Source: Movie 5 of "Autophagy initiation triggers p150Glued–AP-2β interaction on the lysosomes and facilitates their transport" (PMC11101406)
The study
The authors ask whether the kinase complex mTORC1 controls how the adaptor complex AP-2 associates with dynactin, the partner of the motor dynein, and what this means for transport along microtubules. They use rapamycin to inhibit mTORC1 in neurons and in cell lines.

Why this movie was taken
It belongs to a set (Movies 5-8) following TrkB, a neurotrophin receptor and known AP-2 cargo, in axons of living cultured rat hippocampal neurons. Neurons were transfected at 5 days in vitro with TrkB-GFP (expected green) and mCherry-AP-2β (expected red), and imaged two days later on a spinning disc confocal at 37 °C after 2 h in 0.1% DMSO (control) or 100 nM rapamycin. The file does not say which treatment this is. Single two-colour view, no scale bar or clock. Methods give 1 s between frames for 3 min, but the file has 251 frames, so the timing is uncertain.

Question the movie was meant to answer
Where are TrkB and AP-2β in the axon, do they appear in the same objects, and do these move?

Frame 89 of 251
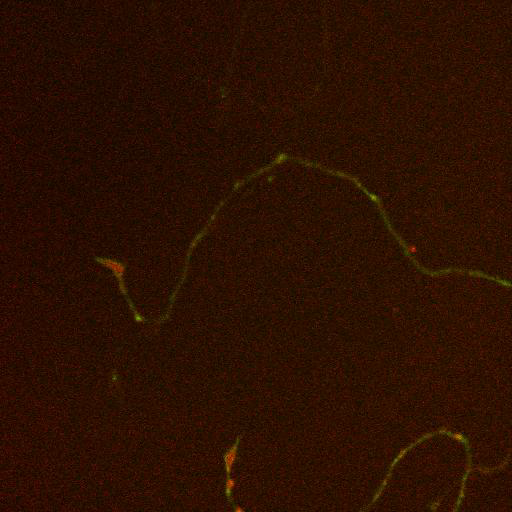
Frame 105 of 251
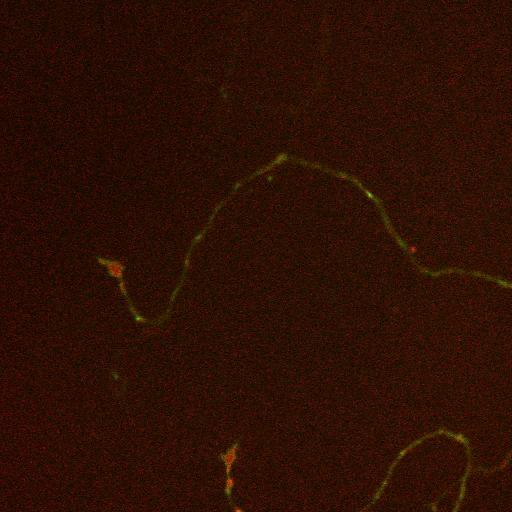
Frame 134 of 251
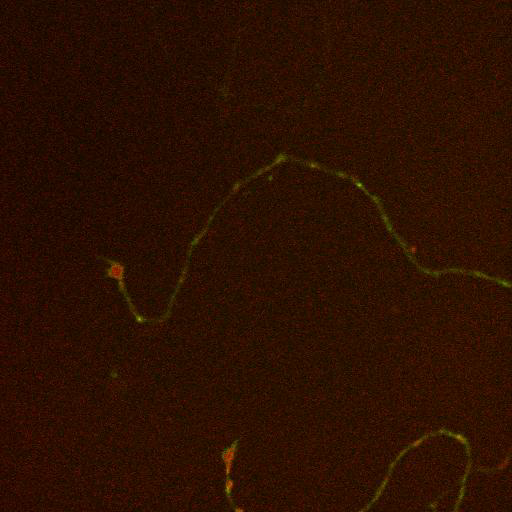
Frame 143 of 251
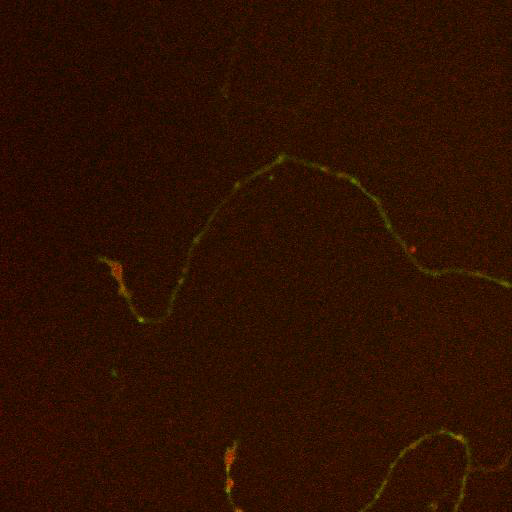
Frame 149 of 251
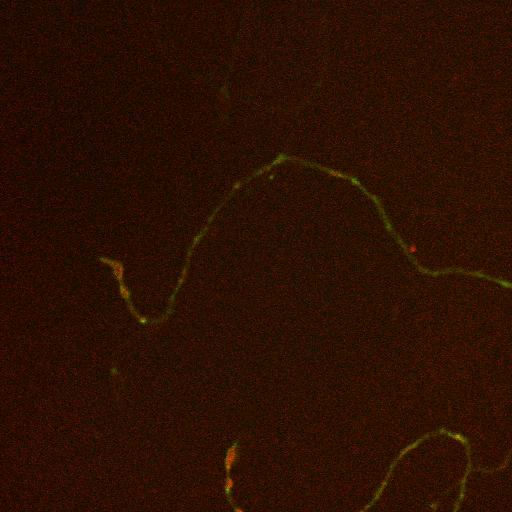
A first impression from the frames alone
A carrier with both AP-2β and TrkB reverses repeatedly without losing either protein. Seen: after moving away from the tip, the spot slides tipward (about 88-127), waits, darts tipward and returns (186-202), then runs away from the tip again (to 251), with both signals following it. Known: AP-2 is proposed to link TrkB carriers to dynactin and dynein; AP-2 carriers moving both ways have been reported. Inference: AP-2β on the carrier does not by itself set direction. Dynactin may also support kinesin-driven runs, or its link may be switched on and off while AP-2 stays bound. A regulated link is what the mTORC1 question is about, but treatment is unknown.

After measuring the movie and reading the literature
AP-2β and TrkB stay together through transport reversals
In one untreated (control) axon, a single moving spot carrying the adaptor AP-2β and a smaller amount of the receptor TrkB turns towards the axon tip and then back towards the cell body with both signals present before and after each turn, so in this one carrier having AP-2β aboard did not by itself decide the direction of travel.

First, what could not be shown. Neither dynactin nor a motor is labelled, so the mechanism is untested. TrkB is not separable from colour bleed during the fast dart. The claim rests on one carrier in one control axon.

What is seen: a kymograph shows one continuous line in the AP-2β and TrkB colours from frame 86 to the end, and the authors' straightened AVI of the same axon shows it again. The spot moves tipward, nearly stops, darts 19 px tipward at frames 186-191, returns 25 px by frame 202, and later runs another 22 px away from the tip, while two nearby landmarks move 4 px or less during the dart. Tracked separately, red turns at frame 193 and green at 194; that is the only large reversal inside the window. The other large turn is at frames 70-88 at a stationary TrkB-bright spot, where a faint AP-2β spot also leaves, so identity there is probable but not proven.

Retention: an apparently AP-2-only spot shows 26% as much green as red, steadily through the movie. Above this bleed, TrkB excess is 10.9 and 10.8 before and after the first turn and 13.1 and 23.1 before and after the second, each larger than every null value taken at the same places when the carrier was elsewhere. So both signals flank 2 of 2 turns. With a harsh 41% factor the first turn becomes marginal (1.2 and 2.6) while the second stands (4.7 and 16.6). The dart gives 4.7 at 26%, 0.2 at 32% and -6.8 at 41%, and a TrkB-only particle seems to pass through then. Before frame 40 the carrier is close to AP-2-only. Amounts vary, so retention means never absent, not unchanged.

Fig. S1F labels this field DMSO, and the S1H DMSO kymograph contains this very carrier. The paper plots it but, in the passages read, does not discuss its reversals. The one rapamycin TrkB axon showed no such reversal, but the scan also missed a visible one in the control, so no treatment effect is drawn. One of two AP-2β/p150Glued movies has a similar oscillating carrier, limited by colour mixing.

The sober reading is an organelle that reverses while its adaptor stays on. AP-2 carriers moving both ways were reported in 2017; autophagic vesicles are known to hold opposing motors and reverse. For this carrier, AP-2β presence did not by itself set direction. Switching of the dynactin link, or dynactin helping kinesin, remains inference. The next test is three-colour tracking of AP-2, p150Glued and TrkB through many reversals.

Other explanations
1) Red-to-green bleed creates the apparent TrkB. Contributes about half the green after frame 86 and almost all before frame 40. Insufficient around turn 2: excess 4.7 before and 16.6 after even at factor 0.41; the paper's separately displayed TrkB kymograph shows the late trace faintly. ~10% that it explains TrkB throughout.
2) Different spots linked into one path. Frames 89-251: ~5%, continuous in AP-2β. Frames 70-88: ~20%; a faint AP-2β spot leaves towards the soma at ~82-97, so fission or exchange could have occurred.
3) A passing TrkB-only particle supplies green during the dart (~60% for frames ~184-192) and may add TrkB to the carrier; another faint particle seems to join at ~227 before the last run.
4) Stretching, drift or focus. Displacement rejected by landmarks; focus may explain intensity swings.
5) AP-2-dynactin link switched with AP-2 retained, or dynactin assisting kinesin. Not excluded, not tested; ~8%.

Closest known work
NEAREST, opened at passages: PMC5385568 (Kononenko 2017). Same: AP-2µ-mRFP puncta in axons move both ways (21.6% retrograde, 7.7% anterograde; 0.47 and 0.38 µm/s), AP-2 co-traffics with LC3, and LC3 with TrkB. Differs: population values. LEFT AS NEW: only that one AP-2β/TrkB carrier is followed through turns with both signals before and after; not found in the passages read, but small and already plotted in Fig. S1H.
PMC6884526 (opened at passages): SIPA1L2/LC3b on TrkB amphisomes, mainly retrograde, some anterograde; another adaptor.
PMC10304398 (opened at passages): autophagic vesicles hold dynein-dynactin and kinesin-1 together and reverse; JIP3/4, ARF6 and LRRK2 set the balance; no AP-2 in passages read.
PMC10662051 (abstract only): reversals without regulators in a reconstituted system.
PMC8319186 and PMC10011603 (abstracts only): TRAK adaptors engage both motors on mitochondria.

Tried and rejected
Noise-based bleed estimates: 0.38-0.53 raw, ~0 after smoothing, reflecting video coding; not used. Pixel regression on the red-only spot gave 0.15. R-G agreement nulls inflated by stationary spots; residual correlation was lower for the true guide (0.23) than for rolled or displaced ones (0.28-0.68), so uninformative. TrkB/AP-2β ratio as a directional marker: varies with bleed, passing particles and perhaps focus. Automatic reversal scan of MOESM6 and MOESM8 (12 px): found the known carrier's turn at frame 91, missed the turn at frame 193, gave one probable linking error at frame 247, and found none in the rapamycin axon; having missed a visible reversal, its negative is weak. Micrometre speeds not claimed: scale and frame interval uncertain. Could not be run: motor or dynactin label, replicate DMSO TrkB/AP-2β field (none supplied).

